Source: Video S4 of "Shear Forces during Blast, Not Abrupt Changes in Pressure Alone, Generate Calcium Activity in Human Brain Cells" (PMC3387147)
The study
The authors built a pneumatic device that delivers blast-like pressure waves to a culture well on a microscope. Changing the fluid volume in the well changes the shear at the cell surface, so the effects of pressure and shear can be examined separately.

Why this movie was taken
It is the with-shear half of a pair. The same field was filmed earlier without shear (380 µl; Video S3). Here the volume is 180 µl and the peak pressure about 11 atm, with other blast settings unchanged. The cells are dissociated primary human fetal central nervous system cells, cultured 2 to 5 weeks and loaded with Fluo-4, a dye that brightens when intracellular calcium rises. Single panel, 20x objective, shown in false colour (apparently blue low to red high; no key is given). Acquisition was 1 image per second, with the blast triggered after the 100th image. The file has 600 frames but only about 300 are distinct, so playback timing is uncertain. No clock or scale bar.

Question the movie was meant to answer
What, if anything, happens to Fluo-4 calcium signal across the field when a blast is delivered with shear?

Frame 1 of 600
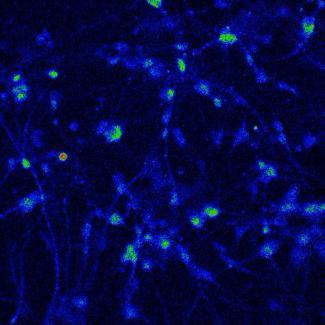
The culture is a mixed network of human fetal CNS cells, probably neurons, glia and progenitors, which Fluo-4 alone cannot tell apart. Rounded or spindle-shaped somata sit singly and in small clusters, and long thin processes run between them, so a disturbance in one cell could reach others through contacts or released transmitter. Cells of this kind normally hold cytosolic calcium near 100 nM, about ten-thousandfold below the medium, by pumping it out across the plasma membrane and into the ER. That steep gradient makes calcium a sensitive readout of mechanical insult: shear could open stretch-sensitive channels, tear the membrane briefly, or release ATP that triggers IP3-driven store release and a wave between cells. The low fluid volume adds shear to the pressure pulse, and the earlier no-shear run on this field is the comparison.

At the start, before the blast, the network appears to be at rest. Fluo-4 is low in most somata and barely above background in processes, with moderate signal in scattered cell bodies. One small, round cell is far brighter, perhaps calcium-overloaded and unhealthy. Because Fluo-4 is not ratiometric, dye loading and cell thickness could also explain such differences, and one frame cannot reveal spontaneous transients.

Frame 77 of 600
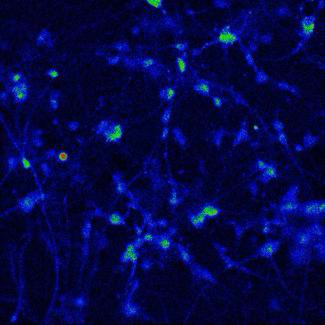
The network as a whole stays at rest, with calcium entry and leak apparently balanced by extrusion and store uptake. Nearly every soma keeps close to its starting Fluo-4 level, processes stay dim, and no rise passes from cell to cell. This fits a pre-blast baseline, and suggests that imaging itself is not driving a network response and that these cells are not firing in synchronized bursts slow enough to be sampled.

Two small sites are active on their own. A short process beside the right-hand cluster flashes repeatedly, roughly every 15 to 25 frames, and a spot in the flat, dim cell at lower left brightens for several frames around frame 45 and begins to do so again near frame 77. Neighbours do not follow, so these are probably spontaneous calcium transients that stay local.

The very bright round cell has not recovered, so its signal is not a brief transient. Sustained calcium overload remains plausible, but so does dye concentrated in a compact, dying cell. In the bilobed pair near the lower centre, Fluo-4 rises modestly where the two somata meet, between about frames 40 and 70, and stays up. This could be a small calcium rise in one cell, or that cell shifting against its partner.

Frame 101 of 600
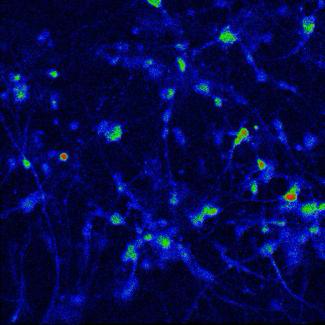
Calcium homeostasis breaks abruptly in a subset of cells as the blast with shear arrives. Between frames 99 and 100 the soma at the outer end of the lower-centre bundle snaps toward the bundle, and the field blurs for one frame, so the mechanical hit falls where the stated trigger puts it. An elongated cell at the right edge brightens in that same frame. One frame later Fluo-4 is very high in the spindle-shaped cell right of centre, the upper member of a touching pair in the right-hand cluster and a larger cell nearer the edge, and rises in a small elongated cell below the pair.

Fluo-4 also picks out thin processes that were barely visible, so calcium is probably rising in neurites too. A central-lower soma brightens modestly, but most cells on the left stay at baseline, arguing against a uniform focus or illumination artefact.

Scattered responders beside quiet neighbours suggest differing sensitivity or uneven local shear. Channel entry, brief membrane tears or ATP-triggered store release could each explain this; no travelling front is resolved yet. The short process beside the right cluster flashes again just before the hit, as it did earlier, so that rise probably belongs to its spontaneous activity and not to the blast.

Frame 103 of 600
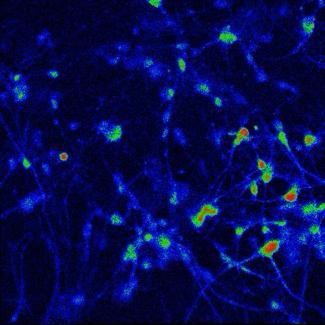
The calcium response is recruiting new cells while most first responders stay high, so the blast with shear has set off a disturbance that outlasts the brief pressure pulse. A large multipolar soma at lower right, near rest a frame ago, rises first, together with a rounded cell near the right edge and the second, larger member of the touching pair in the right-hand cluster. One frame later another spindle-shaped cell, farther right on a long curved process, and a small soma above the multipolar cell follow, while the bilobed pair near the lower centre climbs further and Fluo-4 reveals more connecting neurites.

This staggering fits a signal spreading between cells, probably ATP or glutamate triggering store release or channel entry, better than simultaneous membrane tearing alone. Different latencies to one mechanical hit remain possible. Recruitment now extends toward the centre and bottom, but in patches, with quiet cells among responders and no clean front. The left half stays at baseline. The spindle-shaped cell right of centre and the touching pair's upper member show no recovery yet, although the elongated right-edge cell that lit first has already passed its peak.

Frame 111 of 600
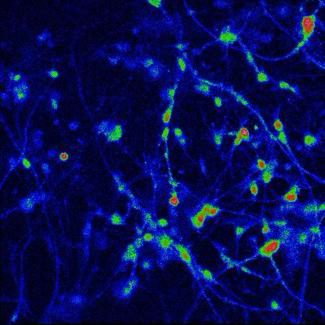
The calcium response is now travelling as a wave, with new cells recruited upward and inward from the right and lower centre. Bundled cells at the lower centre light first, around frame 105. The soma above them follows at about 108, then the beaded chain leading away from it at 109 to 110, while the large upper-right soma fires at 107 and a smaller one below it at 111. Along one long curved process the front enters from the right edge, passes the spindle-shaped cell lying on it at about frame 103 and reaches the far upper-left end at about 110, advancing roughly one large-soma diameter per frame. That is far too slow for a single action potential and points to store release, probably IP3-driven and relayed by ATP or gap junctions. In similar human cultures, blast waves often enter from outside the field and travel mainly through astrocytes by purinergic signalling (PMC4861979). Whether this process is glial cannot be told here.

Several early responders are already dimming, including the rounded and elongated cells near the right edge, the larger member of the right-hand touching pair and the spindle-shaped cell on the curved process. This suggests pumps are clearing calcium and argues against large lasting tears there, although dye loss is possible. The spindle-shaped cell right of centre, the small elongated cell and the multipolar soma stay high. On the left, faint thin processes emerge while somata remain near baseline.

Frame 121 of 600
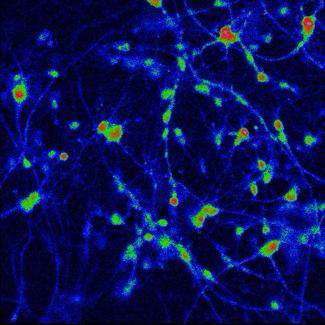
The calcium wave has now reached the left half of the field, quiet when the blast with shear arrived. The two touching somata left of centre and a large soma at lower left rise abruptly almost together, as does the star-shaped soma at upper right. A large upper-left soma follows, climbing over several frames to a high level, and a small cell beside the persistently bright round one joins last. Fluo-4 also reveals fine processes radiating from the touching pair and upper-left soma.

Such late onsets strengthen the case for cell-to-cell signalling, since a brief pressure pulse should strike all these cells nearly at once. The lower-left soma responds before some nearer cells, so there is no clean front. Diffusing ATP with uneven receptor sensitivity, or relay along long processes, could explain this; delayed cell-autonomous responses cannot be excluded.

Meanwhile the lower-centre bundle, the beaded chain and multipolar soma dim slowly, suggesting calcium clearance behind the wave, though they remain elevated.

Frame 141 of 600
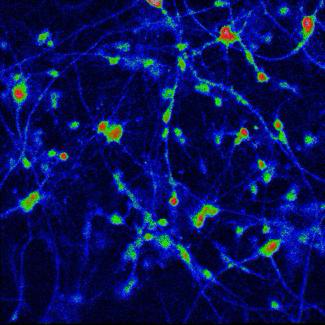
The calcium wave is recruiting its last cells at the upper left while cells behind it recover, so the network is splitting into transient and sustained responders. The far upper-left pair and a small soma beside the upper-centre cluster rise first. Fluo-4 then reveals long, fine processes crossing the upper left, one leading from near that soma. They brighten over several frames, again suggesting slow, regenerative calcium spread, although diffusing ATP arriving along their length could look the same. The top-edge soma climbs further, and the outer end of the lower-centre bundle brightens gradually.

On the right, several smaller somata dim clearly, consistent with calcium clearance. In contrast, the star-shaped, multipolar, upper-left and left touching-pair somata stay high. Their plateau could reflect store-operated entry, continued transmitter stimulation or poor extrusion; near-saturated dye could also hide a partial fall. These bodies and processes remain intact, with no sudden dye loss to suggest gross membrane rupture.

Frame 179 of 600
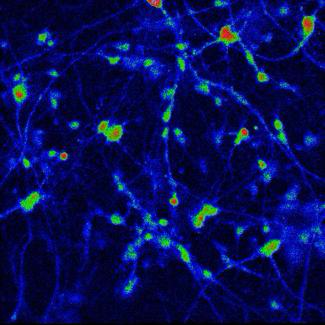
The network has moved from spreading the calcium signal to clearing it. No new soma is recruited, so whatever relayed the wave has probably decayed, or the remaining cells are insensitive or refractory.

Recovery is slow and uneven. Small somata in and below the right-hand cluster and near the right edge lose Fluo-4 signal first, some nearly fading into the background, and many fine upper-left processes dim. The multipolar soma, which seemed to be on a plateau, now declines gradually, as do the lower-left soma and, more weakly, the left touching pair. The star-shaped, top-edge and upper-right somata stay high. The displaced soma at the outer end of the lower-centre bundle still brightens slightly until about frame 175.

By now cells that responded within the first few frames have typically lost about half of their rise, and those recruited last only about one-sixth. Recovery therefore partly follows the order in which the wave arrived, as if each cell starts clearing after its own activation. The spread within each group, with the spindle-shaped cell right of centre still very high, shows that each cell's pumps, exchangers and continuing influx matter too; small cells may also clear faster because of their higher surface-to-volume ratio. Bleaching alone fits poorly, given the unevenness and the stable pre-blast signal; slow dye leakage from some cells remains possible.

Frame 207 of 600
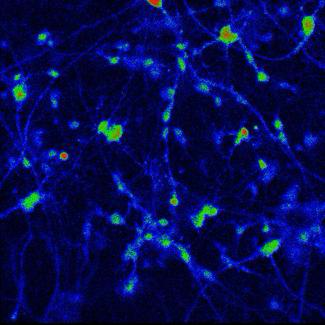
The network keeps clearing calcium slowly, and the cells that had held a plateau are now joining in. The star-shaped, upper-right and upper-left somata all lose part of their peak Fluo-4 signal by small, steady steps, as do the multipolar soma and the bilobed pair near the lower centre. Their sustained phase therefore seems finite, perhaps because store-operated or transmitter-driven entry is waning and pumps and exchangers are gaining on it. As these cells come off near-saturation, dye ceiling may also have hidden an earlier decline.

No soma is newly recruited and no second wave appears. Several small somata and fine processes dim further, yet most large somata remain well above their pre-blast level, so recovery is incomplete. The exception is the brighter lobe of the bilobed pair, which is already close to where it started. The top-edge soma and the spindle-shaped cell right of centre remain among the brightest cells, but they too have begun to decline, so no large responder is fully holding its peak. Cell bodies and main processes remain in place, without sudden dye loss, although slow leakage or some bleaching could add to the fall.

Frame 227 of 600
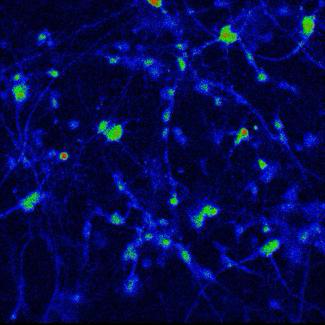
The network goes on clearing calcium, but only slowly, as though extrusion and store refilling barely outpace residual entry. The beaded chain, parts of the lower-centre bundle and several small left-hand somata lose a little more Fluo-4 signal, and fine processes sink further toward background. Within the bilobed pair near the lower centre, one lobe keeps falling while the brighter one barely changes, but the brighter lobe is already back at its pre-blast level and has little left to lose.

One small soma on the left, where several processes converge near the persistently bright round cell, behaves differently. It was moderately bright before the blast and rose only slightly with the wave; within about 20 frames it now fades well below its starting level, while its neighbours change gradually. Strong extrusion after the load, or inhibition of the calcium entry that normally keeps it bright, could do this. Dye loss is possible.

The star-shaped, upper-right, multipolar and left touching-pair somata decline a little and remain above baseline, consistent with continuing influx or weak extrusion, and the spindle-shaped cell right of centre falls only slowly. The spot in the flat, dim cell at lower left pulses again around frame 223 without recruiting neighbours, as it did before the blast. Bleaching or slow dye leakage could contribute to the gentle fall elsewhere.

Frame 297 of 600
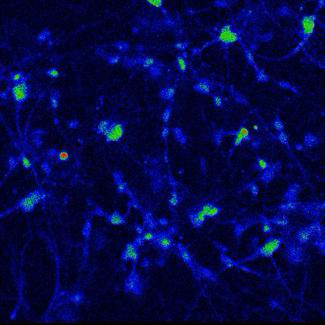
The network is still clearing calcium slowly, and most of it is now close to its pre-blast state. The top-edge soma falls back to its starting level, and the lower-left soma and the smaller member of the left touching pair lose much of their Fluo-4 signal. The larger member of that pair looks brighter, but it was brighter before the blast; both have given up about four-fifths of their rise, so the pair recovers in step. The star-shaped soma edges down. Many upper-left processes and the long curved process fade toward background. The multipolar, upper-right and upper-left somata and the spindle-shaped cell right of centre still hold a clear excess, probably because continuing influx or impaired extrusion keeps calcium up.

The small soma on the left, where several processes converge near the persistently bright round cell, reverses its sudden fade. Its Fluo-4 returns between about frames 230 and 250 to the level it had before the blast and stays there while its neighbours do not follow. A dip that reverses argues against dye loss and for a temporary undershoot of calcium, perhaps while stores refilled or activity was suppressed. A focus change cannot explain it, because adjacent cells and processes stay sharp.

The spot in the flat, dim cell at lower left pulses twice more, a local rhythm independent of the recovery around it.

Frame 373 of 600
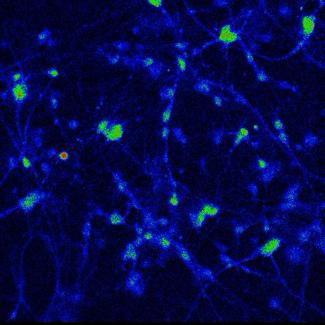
A second, slower calcium rise begins in part of the network, so recovery is no longer one-directional. Fluo-4 turns upward first in the upper soma of the pair on the long curved process, around frame 325. The left touching pair, the beaded chain, the small soma below it, and the upper-right and upper-left somata follow between about frames 340 and 350, the star-shaped soma at about 355 and the lower-left soma at about 365. A smaller upper-right soma and the far upper-left pair rise near the end. Each climbs over tens of frames to a level well below its first peak, and fine neurites at lower centre become visible again.

The staggered timing and the choice of cells favour a real rise over a focus shift. The larger cell of the right-hand touching pair, several small somata beside the risers and the brighter bilobed lobe stay flat, and the persistently bright round cell stays equally sharp. Store-operated entry, renewed ATP or transmitter release, or returning spontaneous activity in connected cells could produce it; no abrupt front like the first one appears.

Elsewhere clearance continues. The spindle-shaped cell right of centre keeps falling steadily, so its overload is not permanent, and the small soma just above the multipolar cell drops below its pre-blast level. The multipolar soma remains elevated with little change.

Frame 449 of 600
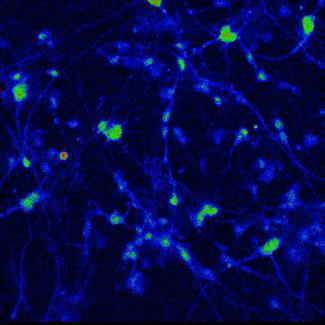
The second, slow calcium rise reaches its last cells and levels off. The smaller upper-right soma keeps climbing, a soma in the lower-centre bundle follows around frame 395, and the top-edge soma rises slightly after frame 400. The long curved process and the fine upper-left neurites brighten between about frames 380 and 410, nearly together along their length, without the sharp travelling front of the first wave. Because many cells beside them stay dim and equally sharp, and the risers turn up at different times, raised calcium in connected cells fits better than a focus shift. Store-operated entry or renewed transmitter signalling could drive it.

One small soma, the upper member of the right-hand touching pair, changes abruptly. It holds a moderately raised Fluo-4 signal, then drops between about frames 423 and 435 and stays down, while the larger cell touching it does not change. Its body remains visible, slightly below its pre-blast brightness, so fast clearance once influx shuts off is the simpler reading; partial dye loss cannot be excluded.

The spindle-shaped cell right of centre declines gradually, consistent with continued extrusion. The star-shaped, upper-right, upper-left, multipolar and left touching-pair somata remain above their pre-blast level, so calcium control is still incomplete there.

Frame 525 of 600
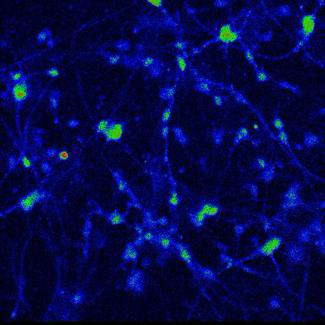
The network settles at a new, mixed steady state, with extrusion and residual entry nearly balanced in most cells. The star-shaped, upper-right, upper-left, multipolar and left touching-pair somata barely change and stay above their pre-blast level, so the disturbance that followed the blast with shear has outlasted the first wave by a wide margin. The brighter lobe of the bilobed pair is also steady, but at its starting level. No front or broad recruitment appears.

The spindle-shaped cell right of centre still loses Fluo-4 signal, consistent with slow clearance, and one small soma beside the upper-centre cluster gains a little. Many small somata on the right are at or near their resting level.

The locally active sites carry on. The short process above the multipolar soma flashes several times, as it did before the blast, and the spot in the flat, dim cell at lower left pulses at about frames 460, 492 and 524, roughly every 32 frames. Neighbours do not follow and both sites return to the same low level each time, so these look like repeating local calcium transients that the wave neither started nor silenced. Such activity also shows that at least these cells still release and clear calcium.

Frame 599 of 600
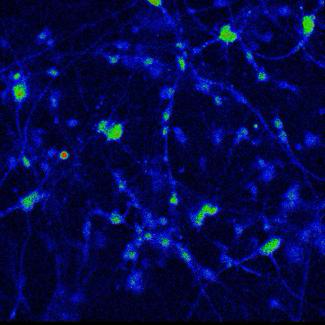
The network ends the recording in a mixed state, partly recovered and close to balance between residual entry and extrusion. The star-shaped, upper-right, upper-left, multipolar and left touching-pair somata hold Fluo-4 above their pre-blast level, with roughly two-fifths to half of their original rise remaining, while many small right-hand somata and the brighter bilobed lobe sit near where they began. No further wave starts. Cell bodies and main processes stay intact, so sustained influx or weakened extrusion fits better than gross rupture, though neither survival nor eventual recovery can be judged here. Incomplete recovery over 10 minutes is also reported for human astrocytes after simulated blast (PMC4861979).

Small local changes continue. The spindle-shaped cell right of centre falls further but remains somewhat above rest. The short process above the multipolar soma keeps flashing, and the spot in the flat lower-left cell pulses at about frames 560 and 589, keeping its rhythm of roughly 30 frames. These are confined, repeating transients while their neighbours stay steady. The small left soma where processes converge dims modestly, from about its pre-blast level to slightly below.

Overall, the blast with shear was followed by a spreading calcium wave and incomplete recovery; shear's specific role rests on the no-shear comparison, not this movie alone.

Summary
Cultured human CNS cells keep resting calcium low by pumping it out or into the ER. Through frame 99 Fluo-4 is mostly steady, apart from two small sites that pulse on their own throughout. Between frames 99 and 100 the blast jolts the field and one soma is displaced; by frame 101 calcium has jumped in several somata on the right. Neighbours join by frame 103, the lower centre and long processes by 111, the left half by 121 and the last upper-left cells soon after. Onset is later farther from the right-hand cells, so the rise spreads, though patchily. Relay by ATP, transmitter or gap junctions, with store release or channel entry in each cell, fits this; in similar human cultures the wave runs mainly through astrocytes by purinergic signalling (PMC4861979). Clearance dominates from frame 179 to about 297, with early responders ahead. Between about 325 and 410 a subset, including the beaded chain, left touching pair and long processes, slowly rises again, cell by cell. By frame 599 many small somata are near baseline, while several large ones stay raised. Every frame differs from its neighbours and the jolt falls at frame 100, as the protocol predicts, so one frame is probably about one second.

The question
The blast with shear is followed by a widespread Fluo-4 rise, which begins in right-hand cells and spreads across most of the field, neurites included. The movie answers this clearly: frames 1 to 99 show the baseline, 100 to 111 onset and spread, 121 to 141 late recruitment on the left, and 179 to 599 slow, uneven recovery with a partial second rise. In the no-shear run of the same field (Video S3), no sampled soma rises comparably, against 55 of 63 sampled cell sites here, so the pair supports a need for shear. It answers only partly how the response starts and spreads, because channel entry, brief membrane tears and released messengers are not distinguished. The fixed no-shear-then-shear order could also matter, since an earlier exposure might sensitise cells.

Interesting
1. After clearing most of their load, about a quarter of the responders rise again over tens of frames and stay up, while cells beside them stay flat. The staggered timing makes a focus shift unlikely (moderate to high confidence); the cause is not known. Store-operated entry, renewed ATP release or returning activity in one cell type could explain it. Ratiometric imaging, store-operated channel and P2 blockers, and later staining for neuronal and glial markers would test it.

2. Calcium advances along the long curved process at a steady pace, about one large-soma diameter per frame between frames 103 and 110, after entering from the right edge. This suggests store release within it, or ATP diffusing past (high confidence in the movement, moderate in the mechanism). Faster imaging with apyrase, purinergic or gap-junction blockers and IP3-receptor inhibition would separate these.

3. The soma at the outer end of the lower-centre bundle snaps toward the bundle between frames 99 and 100 and never returns. Shear may have broken its adhesion and let its process recoil. The displacement is certain; the mechanism is a guess. Its calcium rises only a few frames later, after the right-hand cells, so it did not start the wave seen here. Membrane and adhesion labels, with a membrane-impermeant dye for tears, would test what detachment does to such a cell.

